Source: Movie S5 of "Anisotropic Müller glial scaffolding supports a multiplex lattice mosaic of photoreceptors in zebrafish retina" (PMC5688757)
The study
The authors image the growing edge (margin) of the retina in living, anaesthetised juvenile zebrafish, where new cone photoreceptors are organised into a regular mosaic. They use laser ablation of Müller glia to probe the mechanics of the retinal epithelium.

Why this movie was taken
It is an example of the ablation experiment. The fish is a semi-transparent ruby double transgenic: gfap:EGFP (green) reports Müller glia and trβ2:tdTomato (red) reports Red cones. Glial processes surround each photoreceptor, so photoreceptors appear as rounded gaps in the green. A multiphoton laser was aimed at radial glial processes 25-50 µm below the plane shown; one to five glia were targeted per retina, the number here is not stated. Single panel: each frame is a reconstruction of the outer limiting membrane surface from a z-stack. White dots mark photoreceptor profiles outside the ablation that were tracked to measure strain. Four frames: before ablation ("pre"), then 9, 27 and 54 min after. No scale bar is visible in the first and last frames; the direction of the margin is not labelled.

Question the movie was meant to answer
What happens to the surrounding retinal epithelium, in the plane of the sheet, after Müller glia are ablated?

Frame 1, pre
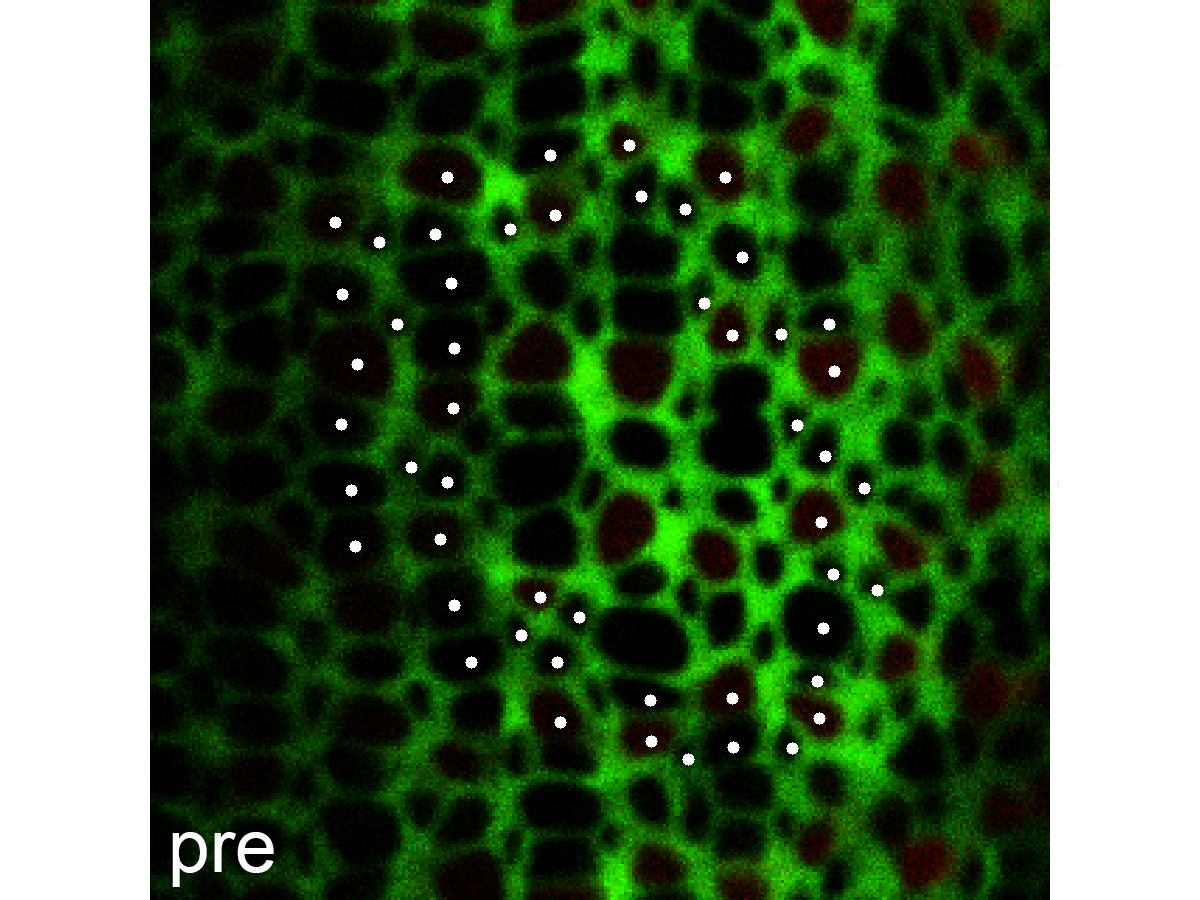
Müller glia and photoreceptors are holding together an intact epithelial sheet, seen here at the outer limiting membrane. In vertebrate retinas generally, this is where glial apical processes and photoreceptor inner segments join through actin-linked adherens junctions, so force can pass from cell to cell across the plane. Each Müller glial cell also spans the retina's depth as a radial process, which allows a laser focused 25-50 µm below this surface to injure glia without aiming directly at the junctions.

The gfap:EGFP network is continuous, with glial cytoplasm filling the spaces between photoreceptors and no wound. The photoreceptors it wraps appear as gaps, and trβ2:tdTomato identifies some as Red cones. Larger unlabelled gaps are probably other cone types, and the smallest ones perhaps rods. Many profiles line up in rows, more regularly where the glial signal is dimmer; elsewhere sizes and spacing vary, and one gap is two-lobed, as if two profiles touch with little glia between.

The tracked photoreceptors ring an unmarked patch, the presumed ablation zone. If the sheet carries tension, removing glia should let neighbours recoil outward; if glia contract or collapse as they die, neighbours should be drawn inward. A static frame cannot reveal which stress exists.

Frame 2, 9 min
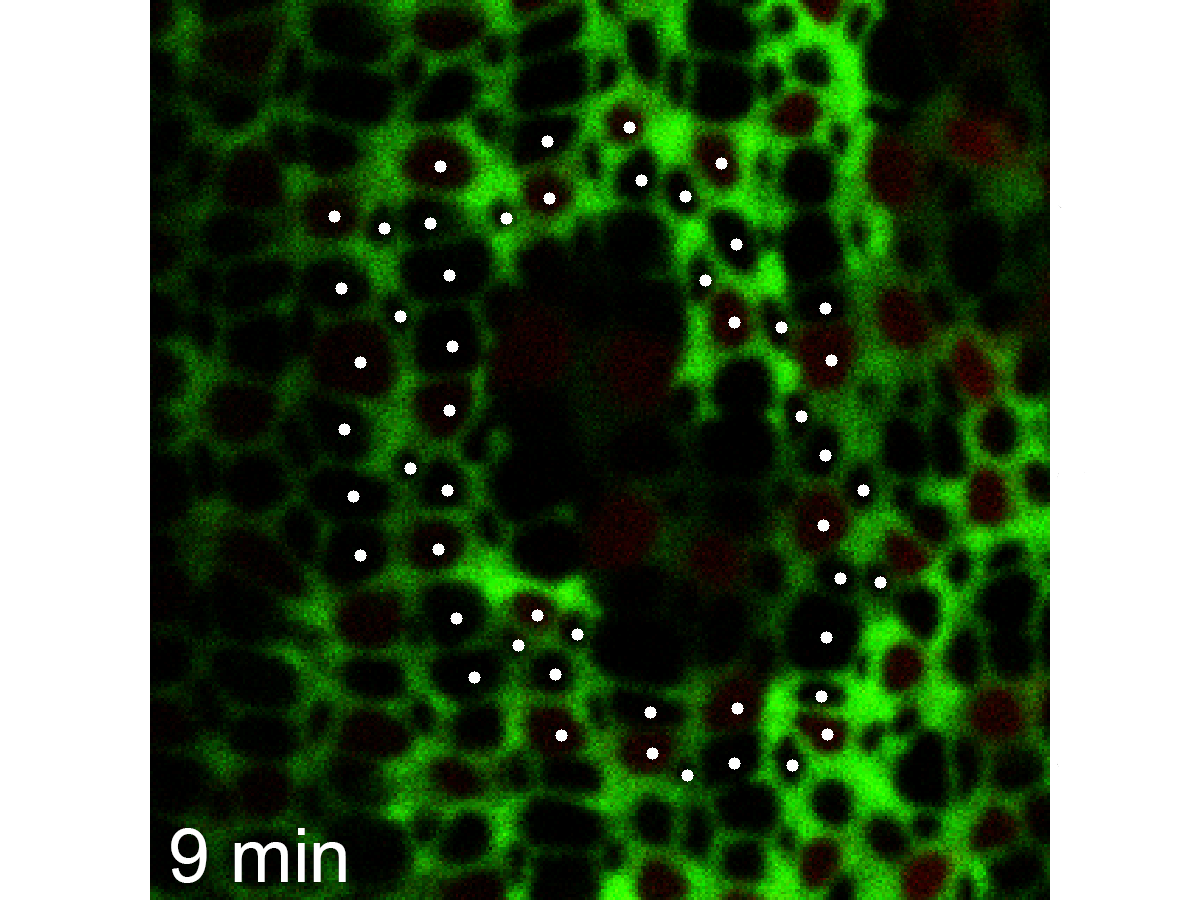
The targeted Müller glia have lost about nine-tenths of their EGFP within 9 minutes, most likely because injured membranes leaked their cytoplasm, though bleaching of freely diffusing EGFP by the laser could add to it. The effect of a hit deep in the radial process has thus reached the apical surface. The glial network is gone from most of the unmarked patch, with only a faint haze left between some cells, but the photoreceptors remain: Red cones there still show dim trβ2:tdTomato in nearly the same arrangement, so this is loss of glial signal rather than a hole in the sheet. Their profiles already look broader, as if the cones swell or relax into the glial space, or are sampled at another depth. EGFP also drops beyond the tracked ring on one side, from further glial damage or a shift in the sampled surface.

The surrounding epithelium moves outward, but mainly along one axis. Tracked photoreceptors at the two ends of the patch separate by about 5% parallel to the aligned cone columns, while those on its flanks spread by 3% at most. Red cones inside the patch do not measurably separate. Uniform drift cannot produce this divergence. Anisotropic tension released by glial loss would explain it, though swelling in the patch against direction-dependent stiffness could too.

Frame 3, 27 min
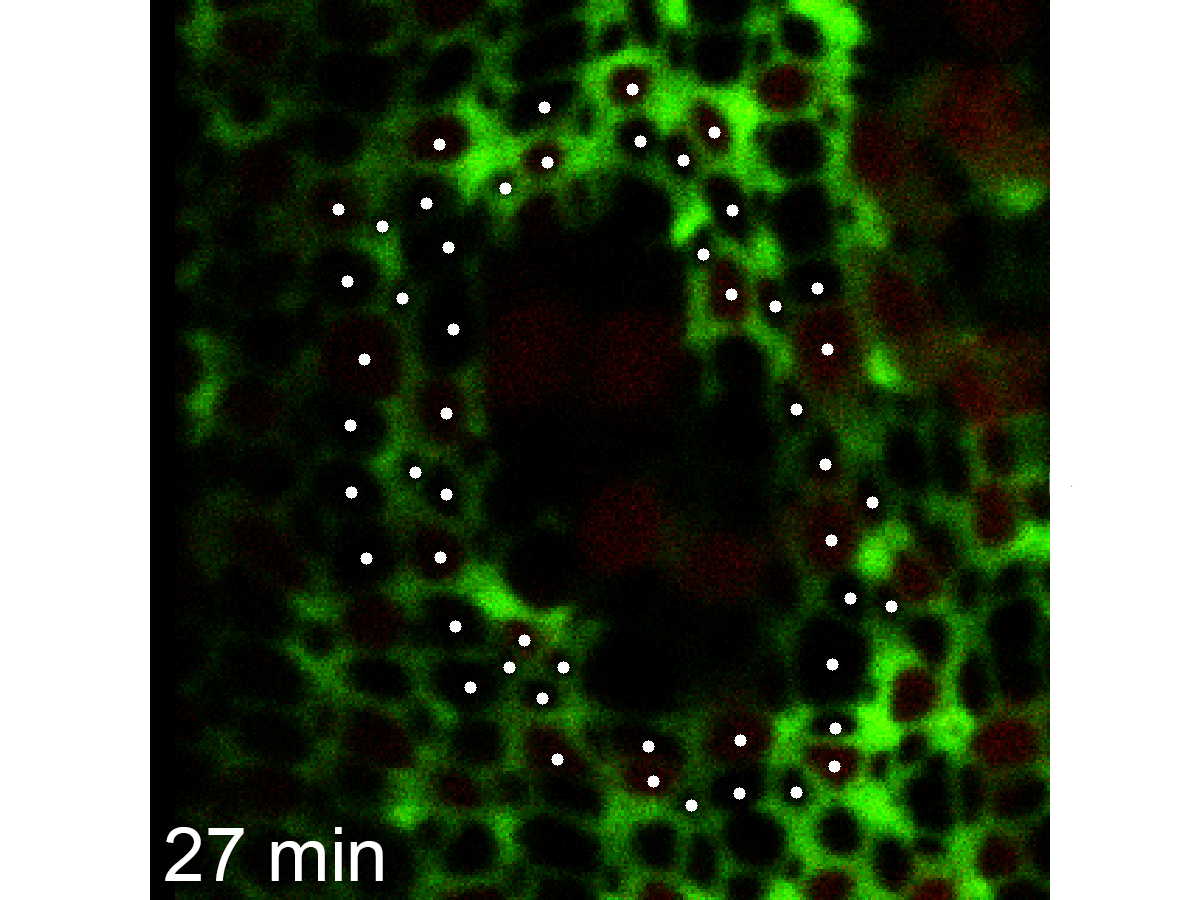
The epithelium is still deforming long after the laser hit, so this is not a single elastic snap. Tracked photoreceptors at the two ends of the patch move farther apart along the cone columns, by roughly a tenth of their separation. The flanks do not behave alike: beside the end nearest the second EGFP-poor area the outer ones draw in by 2-3%, while near the opposite end the patch itself widens by about 4-10%. Several profiles in the column bordering the patch look narrower and drawn out along the same axis, so flank cells are being reshaped as well as moved. Slow viscous relaxation of anisotropic tension fits the lengthening, with intact junctions transmitting the pull.

Inside the patch, the Red cones hardly change position, although the columns beside them lengthen, and they look broader still, so neighbours in a pair now almost touch where glia once separated them. Photoreceptors are probably swelling or relaxing into the glial space, although a different sampled depth could also enlarge their profiles. With the patch widening at one end, outward pushing by swelling stays alive as a contributor.

EGFP has also faded along one flank, and the fading reaches well away from the patch while cell outlines blur. A shift in sampled depth is the likelier cause; delayed leakage from more Müller glia is possible.

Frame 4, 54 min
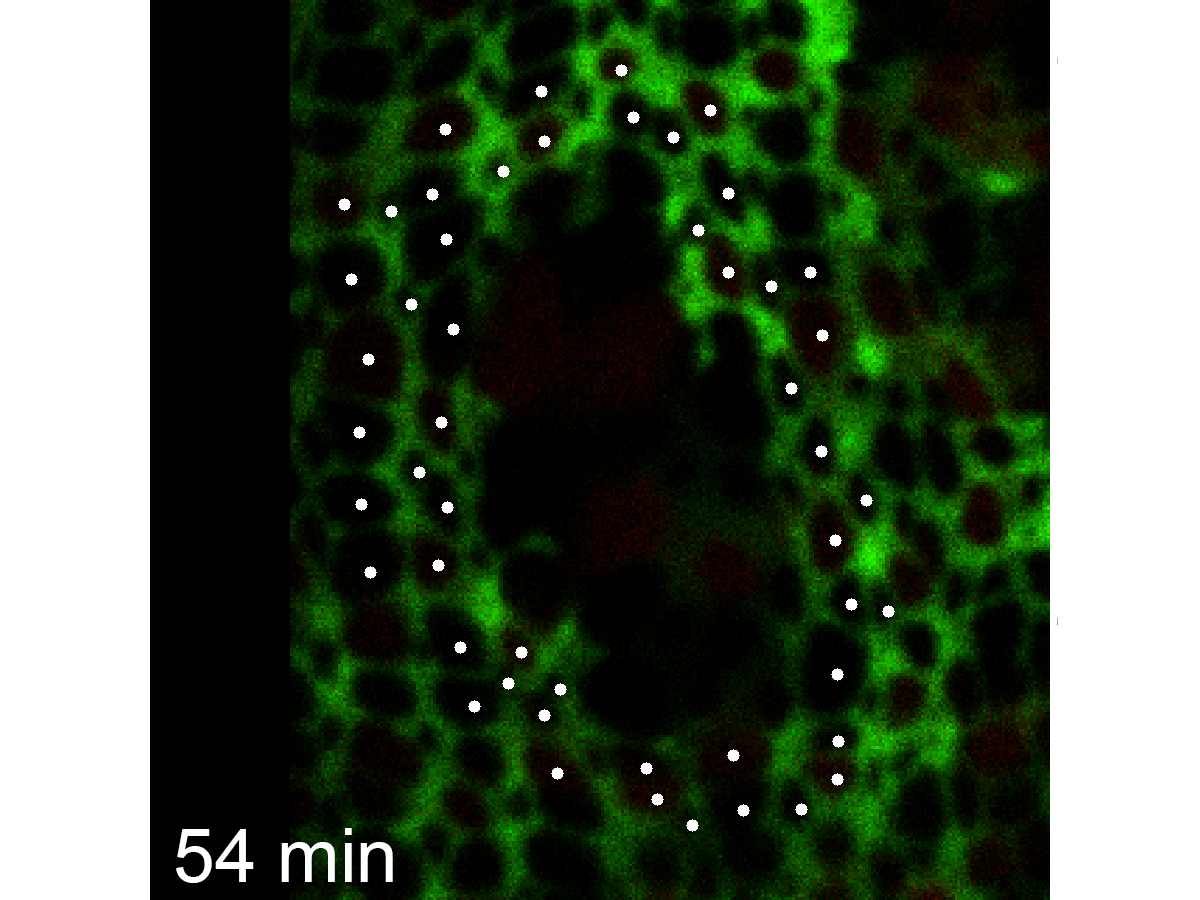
The epithelium is still stretching away from the lesion along the cone columns, but more slowly. Tracked photoreceptors at the two ends separate by about another 5-6% over 27 minutes, compared with roughly a tenth over the previous 18. Many of the outer flank photoreceptors creep inward by 2-3%, so the bands of cells beside the patch grow thinner, while the patch keeps the extra width it gained near one end. Such slowing fits viscoelastic relaxation of an anisotropic tension. Inward creep of the outer flank is not what isotropic swelling alone should give, but the widened end means that a push, channelled by direction-dependent stiffness, could still contribute.

EGFP again outlines photoreceptors along the dimmed flank, and their profiles look crisper. Glia that had leaked their cytoplasm would not refill so soon, so the glia there were probably never lost and had only moved out of the sampled depth.

The patch itself remains almost free of EGFP, with no clear glial infilling. Dim Red cones persist inside; the pair nearest the second EGFP-poor area still nearly touches, and one of the two now looks drawn out along the columns. The photoreceptor layer has not visibly closed or torn open.

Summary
Müller glia and photoreceptors form one sheet at the outer limiting membrane, where adherens junctions join them [PMC3897441]. Before ablation, gfap:EGFP glia wrap nearly every photoreceptor. By 9 min the targeted glia have lost about nine-tenths of their EGFP at this apical surface, although the laser was aimed deeper, probably because their membranes leaked. Red cones persist inside the patch with dim trβ2:tdTomato and look broader, so glial signal is lost without an obvious hole.

The surrounding epithelium then stretches along the cone columns. The ends of the tracked ring separate by about 5% at 9 min, 16% at 27 min and 23% at 54 min. Across the columns the change is smaller and uneven: by 54 min the outer flanks draw in by up to 6% near one end, while the patch widens by about 10% near the other, so the area inside the inner ring grows by roughly 30%. Many profiles in the column bordering the patch become taller and narrower but keep their order, so the sheet deforms without visible neighbour exchange. EGFP is still largely absent from the patch at 54 min. The fading on one flank at 27 min partly recovered, so it was probably a sampled-depth effect.

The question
The surrounding epithelium lengthens along the cone columns, with little net change across them. Comparing the pre frame with those at 9, 27 and 54 min shows this clearly. Drift cannot produce it, nor can a uniform change of scale, because widths do not follow lengths and the stretch falls off away from the patch on one flank. In zebrafish, cone columns run parallel to the retinal margin [PMC3897441, PMC3426565], so if the aligned rows here are those columns the stretch is probably tangential, around the rim; the frames themselves do not label the margin. The movie answers the cause only partly. Release of greater tension along the columns is the simplest reading, with glia helping to bear or balance that tension. Swelling in the patch, channelled by direction-dependent stiffness, remains possible, and the broadened Red cones and widened end keep it open. This is one retina with no unablated control and no frame in the first seconds.

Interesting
1. Lengthening ran at roughly 0.6% per minute until 27 min, then about 0.2%. Simple viscoelastic recoil should be fastest at first, so progressive glial failure or swelling may contribute. Confidence is moderate, with only three intervals. Test with second-scale imaging, a membrane-integrity dye and altered osmolarity.

2. Red cones inside the patch separate along the columns by only about 3% by 54 min, while the bordering column at the same level lengthens by over 20%. The cones without glia may be uncoupled from the stretching sheet, or sampled at a depth that moves less. Confidence is moderate for the difference, low for the reason. Test by labelling junctions and following single cones through full z-stacks.

3. A second area beyond one flank lost most of its EGFP by 9 min and stays mostly dark at 54 min. Persistence suggests more glial injury, but its Red cones blur and some EGFP outlines return, so a depth shift is also likely. Injury there could bias the strain field. Confidence is low. Test by ablating one glial cell at a time with full z-stacks.

4. Strain falls with distance on one flank: matching stretches of the nearer column lengthen by about 22% and of the next by about 14%. On the other flank the nearer column lengthens by about 32% and cells just beyond it by a similar fraction, so the field is lopsided. Photoreceptor shape change seems to absorb it, perhaps protecting mosaic order. Confidence is moderate for the gradient, low for the function. Test by mapping strain across more columns and imaging for days.

